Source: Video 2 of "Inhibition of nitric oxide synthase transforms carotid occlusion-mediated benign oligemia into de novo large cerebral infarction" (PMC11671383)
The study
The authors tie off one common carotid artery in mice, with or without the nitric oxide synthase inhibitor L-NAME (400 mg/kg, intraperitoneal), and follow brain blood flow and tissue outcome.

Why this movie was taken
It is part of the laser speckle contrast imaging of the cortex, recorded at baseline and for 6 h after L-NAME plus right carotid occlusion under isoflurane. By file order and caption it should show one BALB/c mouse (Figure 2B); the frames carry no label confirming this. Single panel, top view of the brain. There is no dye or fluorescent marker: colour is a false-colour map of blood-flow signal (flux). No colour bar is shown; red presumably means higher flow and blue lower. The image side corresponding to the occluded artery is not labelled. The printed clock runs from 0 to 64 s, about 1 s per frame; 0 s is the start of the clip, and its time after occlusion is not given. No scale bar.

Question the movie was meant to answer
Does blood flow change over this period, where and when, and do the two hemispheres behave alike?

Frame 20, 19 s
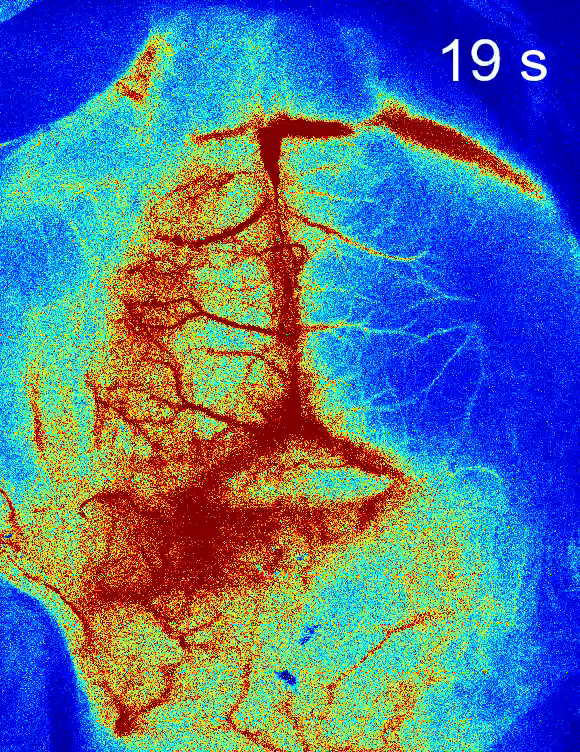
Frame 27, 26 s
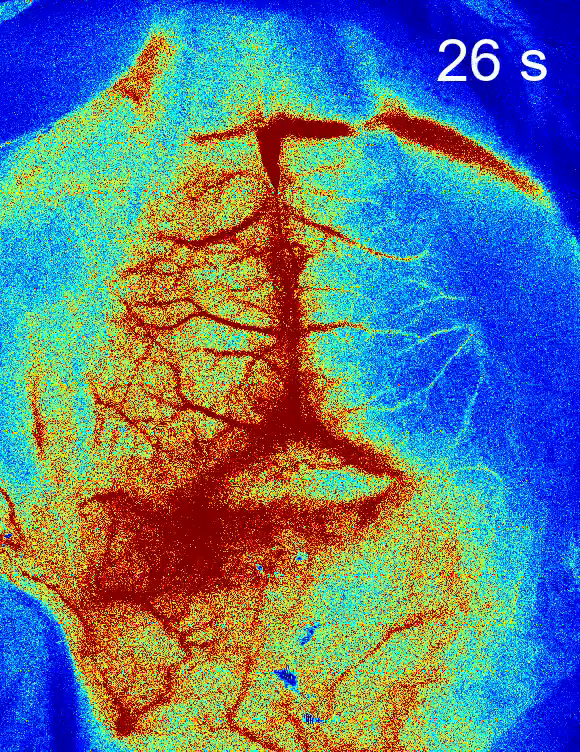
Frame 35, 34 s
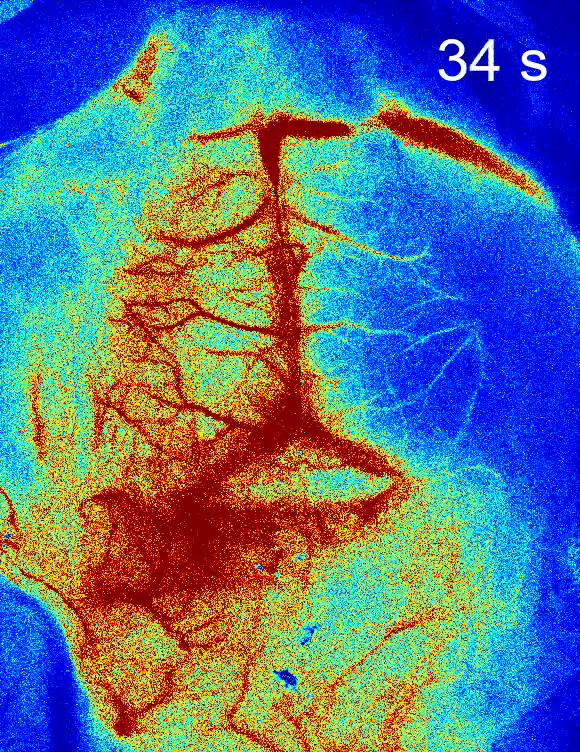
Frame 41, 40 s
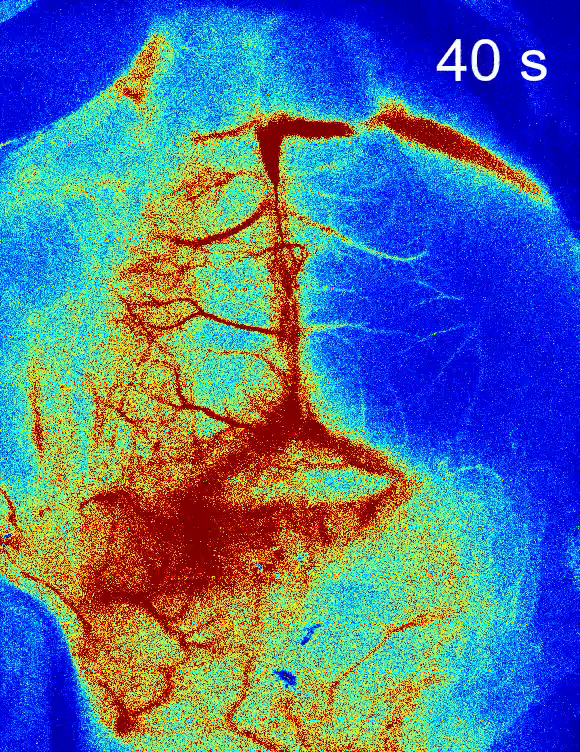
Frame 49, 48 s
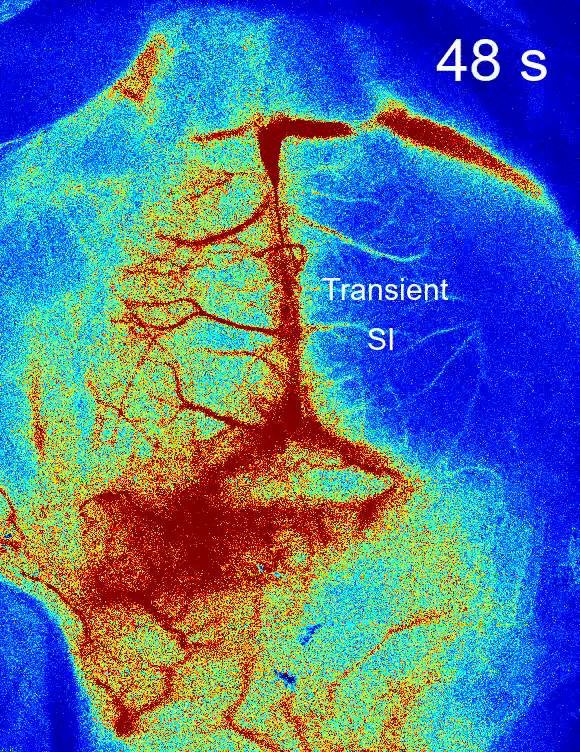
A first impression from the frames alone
The opposite lateral cortex may change out of phase with the starved territories. Seen: near the first trough (20 s) the opposite lateral cortex is still densely high-flux while its parasagittal tissue has dimmed. By 25-27 s the parasagittal and weak-side cortex recover, yet the lateral cortex looks slightly paler. The pattern seems to repeat: lateral patches are still strong at 42-43 s and paler at about 49-56 s while the other territories refill. Inference: a pure fall and rise in arterial pressure should not make this cortex slip while its neighbours recover. Blood may be redistributed between the open carotid's middle cerebral branch and the shared anterior cerebral and communicating supply, so that the donor loses as the recipients gain. Delayed autoregulation in the donor cortex is another option. The notes call this territory nearly unchanged and do not explain the timing. Saturation of the scale and movement at 21 s limit confidence.

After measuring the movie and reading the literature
Opposite-side outer cortex follows its own flow timing
In one mouse, during a minute-long loss and return of brain blood flow after one neck artery was tied, the strip beside the midline on the open side moved with the starved side, while the outer cortex there followed its own timing and changed in the opposite direction about three-fifths of the time.

What is missing comes first: this mouse has no pressure trace, no vessel calibre and no raw flux, and there is one mouse with two dips. Mechanism is therefore untested.

In the movie the weak hemisphere pales twice, with minima near 21 and 44 s. The first reader suspected that lateral cortex of the opposite hemisphere was out of step. The pixels support that. I converted colour to a 0-255 scale and read the low end of each block, where under 1% is saturated. The opposite parasagittal strip and weak-side medial cortex move together (r 0.99); opposite lateral cortex does not (r -0.12), although its own three parts agree at 0.87-0.96. Over all 5-, 8- and 10-s intervals with a clear medial change, lateral cortex changed in the opposite direction in 30/49, 25/47 and 29/45; the control pair did so in 0, 1 and 1. A second decoder, removal of 20-27 s and regression on scalp leave this standing. The border is a step in all 13 rows, where the anterior-middle cerebral watershed is expected.

Several results limit the claim. The low correlation is not unusual under circular shift (29%), the 10-s lag is not significant (p 0.20), correlation is near zero in the second half and positive over detrended 0-20 s, and lateral cortex is flat at 33-43 s while neighbours fall. "Decoupled, often opposite" is right; "antiphase" is too strong.

Opposite signs on two sides of a border exclude a uniform passive pressure effect. Separate territorial control is likely. Redistribution through the shared anterior supply fits some intervals; a separate tone rhythm fits about as well.

Opposite-direction change appears in 0 of 2 other movies: Video 1 is too saturated, and Video 3 shows a later lateral fall in the same direction with a front. Here medial and weak-side cortex fall within about 4 s, while the same measure finds fronts in Videos 1 and 3, so a travelling wave in view is unlikely.

The paper prints this event (Figure 2B) without comment on this zone. Its one-minute group curves show contralateral regions dipping together (Figures 2D, S4, S5), which speaks against a general opposite response. PMC10815552 is nearest: shared anterior supply, pial drainage, contralateral loss under L-NAME. What is left as new is the second-scale, sharply bordered difference in one spontaneous episode. Raw flux with pressure and both middle cerebral arteries, over many episodes, would decide.

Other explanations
These overlap with each other and with the explanation above.
1. Independent or delayed tone rhythm in the lateral territory, without exchange of blood: 0.4. For: NOS inhibition provokes slow flow oscillations in rats (PMC3013104); arterioles often lack network synchrony (PMC12361817). Against: those oscillations are 4-12 per min, faster than this ~23-s spacing; lag not significant. Not separable from redistribution in two cycles.
2. Systemic pressure swing. A uniform passive effect is unlikely (0.03): adjacent cortex has opposite signs. With territory-dependent autoregulation it remains possible (0.15). Against: no event-related pressure change in group data (5 mice, Figure 3E; also one UCAO-only mouse, Figure S6). Pressure untested in this mouse.
3. Spreading depolarisation front crossing the midline: 0.05 for the difference seen. Column half-times in medial and weak-side cortex lie within 11.3-13.6 s (first fall), 32.7-36.5 s (second fall) and 50.9-53.1 s (recovery). The same measure finds fronts in Video 1 (1.9 to 33 s) and Video 3. A small order remains, the weak lateral side leading the second fall by 1-3 s, so a fast or out-of-view event is not excluded; no electrical recording.
4. Artefact (saturation, movement, palette): 0.05 for the main result. Against: low-percentile readout, second decoder, leaving out 20-27 s, scalp regression. For: over 28-60 s Llat also tracks left scalp (r 0.7-0.8); frame jumps are shared; shift above 1 pixel at frame index 0 and 61-64; late neck rise after 51 s may be movement.

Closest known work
Nearest: PMC10815552 (opened). Same: mouse unilateral carotid occlusion, L-NAME and NOS knockouts, laser speckle, frontoparietal and temporal regions of both hemispheres, common ACA, drainage through pial collaterals, contralateral reduction in both regions under L-NAME. Differs: response to the occlusion itself, group averages. Left as new: in one later spontaneous episode, the two contralateral zones keep different, often opposite, second-scale timing with a sharp border.
PMC3013104 (opened): NOS inhibition and thromboxane-driven CBF oscillations in rats, parietal laser Doppler; no occlusion, no territory map.
PMC12361817 (opened): speckle vasomotion in healthy awake mice; notes lack of network-wide synchrony.
PMC11671383: the source (opened).
Seen only in search lists, not opened: PMC9259535, PMC12939069.

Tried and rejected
Steady antiphase: not supported (r 0.02 in the second half; positive over 0-20 s; circular shift 29%). Fixed 10-s delay: p 0.20 detrended, 0.06 raw. My first version relied on hand-picked intervals; the all-interval count replaces them. Front through lateral cortex: lag 10-11 s in every row from y=200 to 450, trough 49 s in most rows and 57 s in the last two, so no clear gradient. Saturation, decoder, scalp disturbance: result survives. Lag patch in weak-side cortex coincides with the drawn arrow and text; ignored. A check failed (missing module).

